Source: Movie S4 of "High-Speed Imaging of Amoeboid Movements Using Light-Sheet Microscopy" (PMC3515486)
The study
The authors build a light-sheet microscope (ezDSLM) on the illumination optics of a confocal. The light-sheet and detection objective are scanned together, so the specimen is not moved. They test it on amoebae moving on glass.

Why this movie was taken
It is one of the time series used to test the system on untreated, freely moving Amoeba proteus in KCM medium. The lipophilic dye DiI (shown in greyscale) labels the plasmalemma, the multilayered cell surface including the plasma membrane; accumulated dye can form bright clusters. Single panel, 336 x 256 pixels, 40x water-dipping objective. The text cites it as a Z-stack time series; each frame is probably a maximum projection, but the caption does not say so. There are 29 frames; the printed clock runs from 0.000 to 2.324 sec, about 0.083 per frame. The unit is doubtful: the paper says a typical 100-slice stack takes 2.5 s, so the clock may really be in minutes. No scale bar.

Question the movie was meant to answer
How do the cell's outline, its protrusions and the labelled surface change over time, if at all?

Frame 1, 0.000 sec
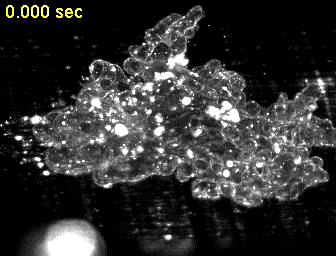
The system is one giant cell, *Amoeba proteus*, which crawls by pushing out pseudopodia. In work on this species, a contractile actin-myosin cortex lies beneath the plasmalemma and surrounds fluid endoplasm. Pressure from cortical contraction is thought to drive endoplasm into places where the cortex yields, and the cytoplasm gels again at the advancing tip. The plasmalemma, a membrane with a thick outer coat, is folded, and those folds can supply surface as lobes extend. DiI marks this layer, so the movie asks whether outline, protrusions and surface are remodelled together, and how fast.

At this moment the cell has no single dominant leading pseudopod. Its body branches into several arms, each edged with short, blunt or nearly spherical lobes, whose thin labelled rims enclose darker cytoplasm. These are probably small pseudopodia or blebs, but a single frame cannot show which are growing or withdrawing. This crumpled surface holds far more membrane than a smooth cell would need, a possible reserve for extension.

Intense DiI clusters crowd the central body and the base of the narrow upper arm. They could be dye stuck to the surface coat or dye taken up into vesicles; if this is a projection, it cannot separate the two. Their movement relative to the rims may help.

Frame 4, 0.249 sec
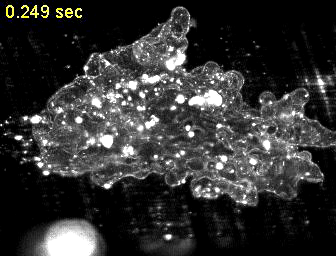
The amoeba is pushing out its flank between the narrow upper arm and the left end, probably because endoplasm flows in where the cortex yields. One rounded lobe there swells step by step until it spreads into a broad, smoother margin, while the knob above it stays as a corner and the upper arm's base widens as its own knobs disappear. The labelled rim stays continuous, which fits folded plasmalemma opening out to cover the expanding region, though membrane addition is not excluded.

On the opposite side, the arms lose many small lobes and some tips draw back slightly, while several large DiI clusters inside the outline drift toward the expanding flank. Specks outside the cell stay put, so this is real transport; endoplasmic flow or surface movement could carry the clusters. Contraction on that side may supply the flow.

The flank's margin advances by roughly 5 to 7% of the cell's visible length. For a cell hundreds of micrometres long, that is implausibly fast in a quarter second. Spread over 15 seconds it would be one to a few micrometres per second, close to speeds measured in this species (PMC9986612), which favours a clock in minutes.

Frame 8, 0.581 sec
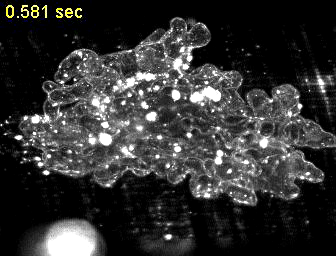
The amoeba has stopped advancing its flank as one front and now pushes out separate lobes, probably because the cortex yields at several spots while holding or contracting between them. The small knob above the flank swells in every step into a large rounded lobe. Below it, the smooth margin splits into narrower lobes, with dark clefts cutting into what was cell body, so the merged margin was only temporary.

The upper arm shows a similar switch: its old tip shortens as a side bud appears and balloons beside it, as if endoplasm were being diverted. The left end extends early, then stalls. New lobes keep continuous DiI rims, so surface is supplied as fast as they swell.

Most large DiI clusters barely shift and stay out of the new lobes, weakening the idea that general flow carries them; they may be held in gelled cytoplasm or at the surface. Rims inside the body come and go between alternate frames, probably reflecting sampling rather than vesicle turnover.

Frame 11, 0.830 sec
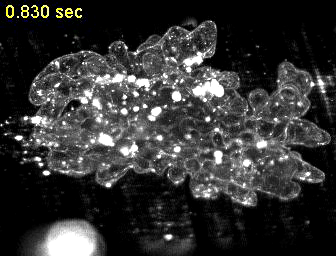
The amoeba is now enlarging some of its separate lobes into broader pseudopodia and withdrawing elsewhere, probably as endoplasm is redirected between them. On the flank, the large lobe and the narrow ones beneath it advance as one wide front; rims still visible inside it suggest that some lobes overlap rather than fully merge. The left end next to it draws back, making it a plausible donor. DiI clusters there stay put as the margin leaves them behind, probably stuck to the glass or to shed surface material.

In the upper arm, the side bud keeps growing and absorbs most of the old tip, supporting diversion of flow. A new bud appears between this arm and the flank, and an opposite arm extends stepwise through a fresh lobe while the pointed arm beside it shortens slightly. Much of the lower margin hardly moves, so cortical yielding is local.

Clusters along the upper arm's side shift outward with its expanding edge, suggesting surface or cortical attachment, while most central clusters move little.

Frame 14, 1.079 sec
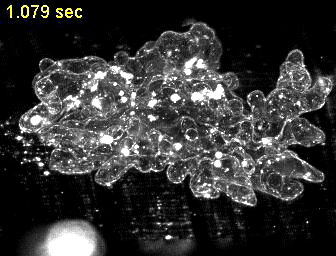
The amoeba is reversing the balance between its flank and left end, probably because the cortex contracts under one region and yields under the other. The broad flank stalls and draws back slightly, apart from one new knob. The left end, which had been retreating, now pushes out a lobe that grows over successive steps. It extends past a DiI cluster that does not move, as expected if the cluster is stuck to the glass, although overlap in a projection remains possible.

The opposite arm forks into two extending branches, one capped by a fresh bud, so its flow may now be split. The upper arm broadens sideways more than it lengthens, and the bud between it and the flank shrinks, showing that not every bud becomes a pseudopod.

DiI clusters beneath the flank shift toward it while its margin retreats, which could reflect local contraction or flow; several deeper ones barely move. Many internal rims sharpen simultaneously, probably an imaging effect rather than new vesicles.

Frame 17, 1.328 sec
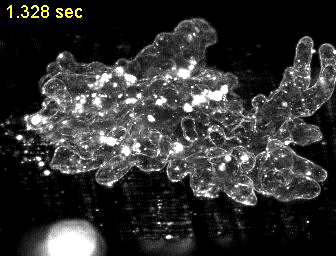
The amoeba is probably feeding more endoplasm into its forked opposite arm, where both branches lengthen into smoother, finger-like pseudopodia. One stalls in the last step while its twin keeps advancing, so the fork shares flow unevenly. A labelled speck on the stalled branch's edge rides forward with it, and several rounded lobes become less distinct, consistent with existing surface unfolding and moving outward.

A rotating view of this cell at about clock 1.162, Movie S3 of the same study, shows that the glass lies obliquely to the line of sight. The forked arm stands up from the cell into the medium, while the lower margin rests on the glass. These fingers are therefore free pseudopodia, not an attached leading edge. The largest DiI group, beside the arm's base, lies on or near the surface facing away from the glass.

At the arm's base, the U-shaped rim that seemed to close it off fades and dark cytoplasm becomes continuous with the body. This probably reflects a widening channel for endoplasm, though a moving fold could look similar. The lower neighbouring branch also extends.

The left end's new lobe collapses around its fixed DiI cluster and the adjacent margin withdraws. The upper arm narrows on one side, while the DiI clusters at its base shift inward.

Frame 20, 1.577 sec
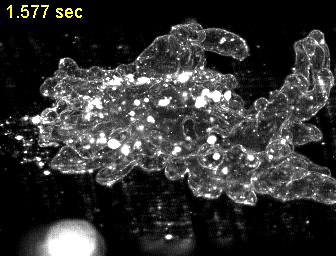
The amoeba has opened a new outlet in its upper arm, probably because the cortex yielded beside the old tip. A short stub grows there into a long, curved finger while the old dome shrinks slightly and folds appear along the arm's side, as if endoplasm were draining out of it. DiI clusters inside the finger advance faster than its tip, which fits endoplasm streaming forward through its core.

In the central body, a separate large cluster, which only touches or overlaps the big group at 1.328, travels past it to the side of the dark channel leading into the forked arm. It slows as it goes, while the group barely moves. Flow may carry it along a local channel, but this is not shown: in *A. proteus*, DiI aggregates stick to the plasma membrane and have been used to follow surface movement (PMC9986612). Some stationary spots keep their place as exactly as the specks outside the cell, so they may lie on the glass beneath it instead of in gelled cytoplasm.

In the forked arm, the two fingers now touch or overlap at their ends, and a bud forms there; fusion is not shown. The lower branch keeps extending past the field's edge. The left end retracts further and becomes more wrinkled, leaving its fixed cluster at or beyond the margin, consistent with rear contraction.

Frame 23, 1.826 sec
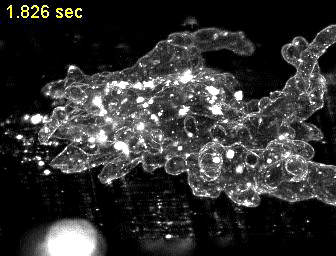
The amoeba is channelling its forked arm's outflow into one outlet, probably because the cortex gave way at the bud and pressure-driven endoplasm now favours that path. The bud lengthens in every step into a smooth finger that reaches the field's edge, while the outer branch shortens beside it. Their divergence argues against fusion, so the earlier contact was probably overlap. A side bud then appears and swells at the new finger's base, so the outlet is already dividing.

The upper finger, by contrast, creeps forward and then stalls as its arm shrinks further. Part of the left margin draws in, and several central DiI clusters shift toward the forked side, consistent with rear contraction feeding the opposite front.

One compact cluster splits from the end of the large DiI group and moves steadily outward to the faint margin of the body, away from its former neighbours. Since that group lies near the surface away from the glass, this piece is probably loosening from the cell's outer coat.

Near the base of the lower branch, a small ring abruptly enlarges into a double-rimmed oval and persists, and another rim appears over that branch. These are probably lobes growing toward or away from the objective, seen nearly end-on, although the projection cannot exclude large vacuoles or cup-like folds.

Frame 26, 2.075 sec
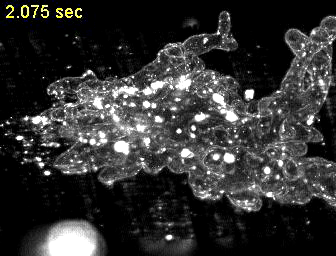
The amoeba is shifting contents toward the forked side while outlets there and on the upper arm keep switching, probably as contraction drives endoplasm to wherever the cortex yields. At the left end, the upper lobe begins to withdraw and the middle tip thins and disappears, leaving more of the fixed DiI deposits outside, while the triangular lower lobe barely moves. Several central clusters shift toward the fork, the most central one starting late, while others stay put. That could be flow in local channels or surface moving toward the arm.

The cluster that split from the large group now lies wholly outside the cell and keeps moving away, in dark medium between body and arm. DiI material has therefore left the cell, which places that aggregate on the outer surface and not in a vesicle.

On the upper finger, a bud appears behind the tip and lengthens into a thin pseudopod as the old tip retracts. DiI inside the parent finger moves back toward the body, suggesting that withdrawal there outweighs supply to the bud.

The forked arm broadens and its small basal knobs smooth out. Its side bud grows rapidly, then draws back toward the arm in the last step. The double-rimmed oval and the ring over the lower branch remain as fainter outlines while rims soften across the whole cell, so their fading does not show that either structure has gone.

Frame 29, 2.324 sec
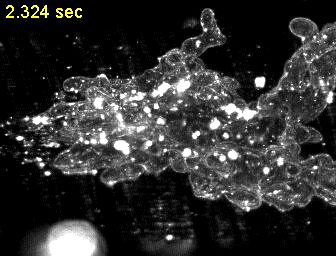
The amoeba's forked arm is becoming one broad limb, probably because endoplasm now favours it over separate fingers. The arm widens outward and a DiI cluster on its outer edge rides along. The slit between its overlapping fingers opens more clearly up to 2.241 sec and nearly closes only in the last step, so the limb may consist of overlapping parts and not a fused one. Its side bud recovers from the brief pullback, then rounds into a knob on a narrow neck, perhaps because little endoplasm now enters.

Several central clusters move toward the fork, then nearly stall in the last step, while neighbours stay fixed, so whatever carries them works in pulses. The cluster outside the cell also moves farther away, then slows, so it may still be tethered or be dragged by fluid beside the arm.

The left end does not retreat as one. Its upper lobe withdraws by about 5% of the cell's visible length, but a thin pointed lobe below it reaches back over the fixed deposit by 2.241 sec and the triangular lower lobe holds. Rear contraction there is local at most. The upper finger shortens, carrying its thin bud and internal DiI back.

The double-rimmed oval and the ring sharpen at 2.241 sec together with rims elsewhere and are still present. They may be long-lived lobes or vacuoles.

Overall, the amoeba remodels outline and surface together, with rims staying continuous as outlets switch.

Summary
*Amoeba proteus* is known to move by contracting an actin-myosin cortex, which pushes fluid endoplasm into places where the cortex yields. Folded plasmalemma can supply surface for the new lobes (PMC9986612). This movie shows membrane and shape, so cortical forces and flow are inferred. At clock 0.000 the cell had many short lobes and no dominant front. By 0.249 its flank swelled into a broad margin, which split into separate lobes by 0.581, partly recombined by 0.830 and stalled by 1.079. The left end briefly extended at 1.079, then collapsed. The forked arm grew two smooth fingers by 1.328, and one outlet reached the field edge by 1.826. A side view in the same study's Movie S3, at about 1.162, shows this arm standing free of the glass. The upper arm sent out a finger by 1.577, which was retracting by 2.075 while budding. From 1.577 onward the left end withdrew unevenly and several DiI clusters shifted toward the fork, so scattered probing gave way to a tendency toward one side. One DiI cluster left the cell by 1.909. If the clock is really in minutes, these are ordinary amoeboid speeds.

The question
The outline and protrusions change continuously. Lobes swell, merge or overlap, bud and retract, and the cell ends with its left end narrowed and its forked arm enlarged (compare 0.000, 0.581, 1.328, 1.826 and 2.324). The movie answers this part clearly, except where limbs leave the field and because an oblique view mixes height above the glass with spread along it. It answers the surface question only partly. DiI rims stay continuous around new lobes, and crumpled arms smooth as fingers extend (1.328), which fits unfolding plasmalemma, but added membrane would look similar. Probable projection hides overlap, and rims soften or sharpen together across the cell, so a fading rim is weak evidence that a structure has gone. Absolute rates remain unresolved because the clock unit is doubtful and there is no scale bar.

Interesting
First, some lobe tips on the lower margin keep nearly the same position, marked by bright spots that shift by only about 1% of the cell's length from 0.000 to 2.324, while their flanks change shape. The side view places this margin on the glass, so they may be adhesion sites that resist contraction. I am fairly confident they stay in place and moderately confident about adhesion; interference reflection or TIRF imaging of the contact area, or a less adhesive substrate, would test this.

Second, some central DiI clusters move toward the fork from 1.577 while neighbours stay still. Endoplasmic channels between gelled regions would do this, but so would surface moving toward the arm past spots stuck to the glass. I am confident about selective movement and undecided about channels. Inert injected beads tracked in 3D alongside an actin marker could separate these.

Third, one cluster splits from a group near the upper surface at 1.660, crosses the margin by 1.909 and moves on through the dark medium to 2.324. The amoeba probably releases dye aggregates, perhaps with surface coat. I am fairly confident of the release and unsure whether coat goes with it or a tether remains. Deposits beside the left end are weaker evidence, since some were there at 0.000. Individual z-slices, a covalent surface label and cell-free dye controls would help.

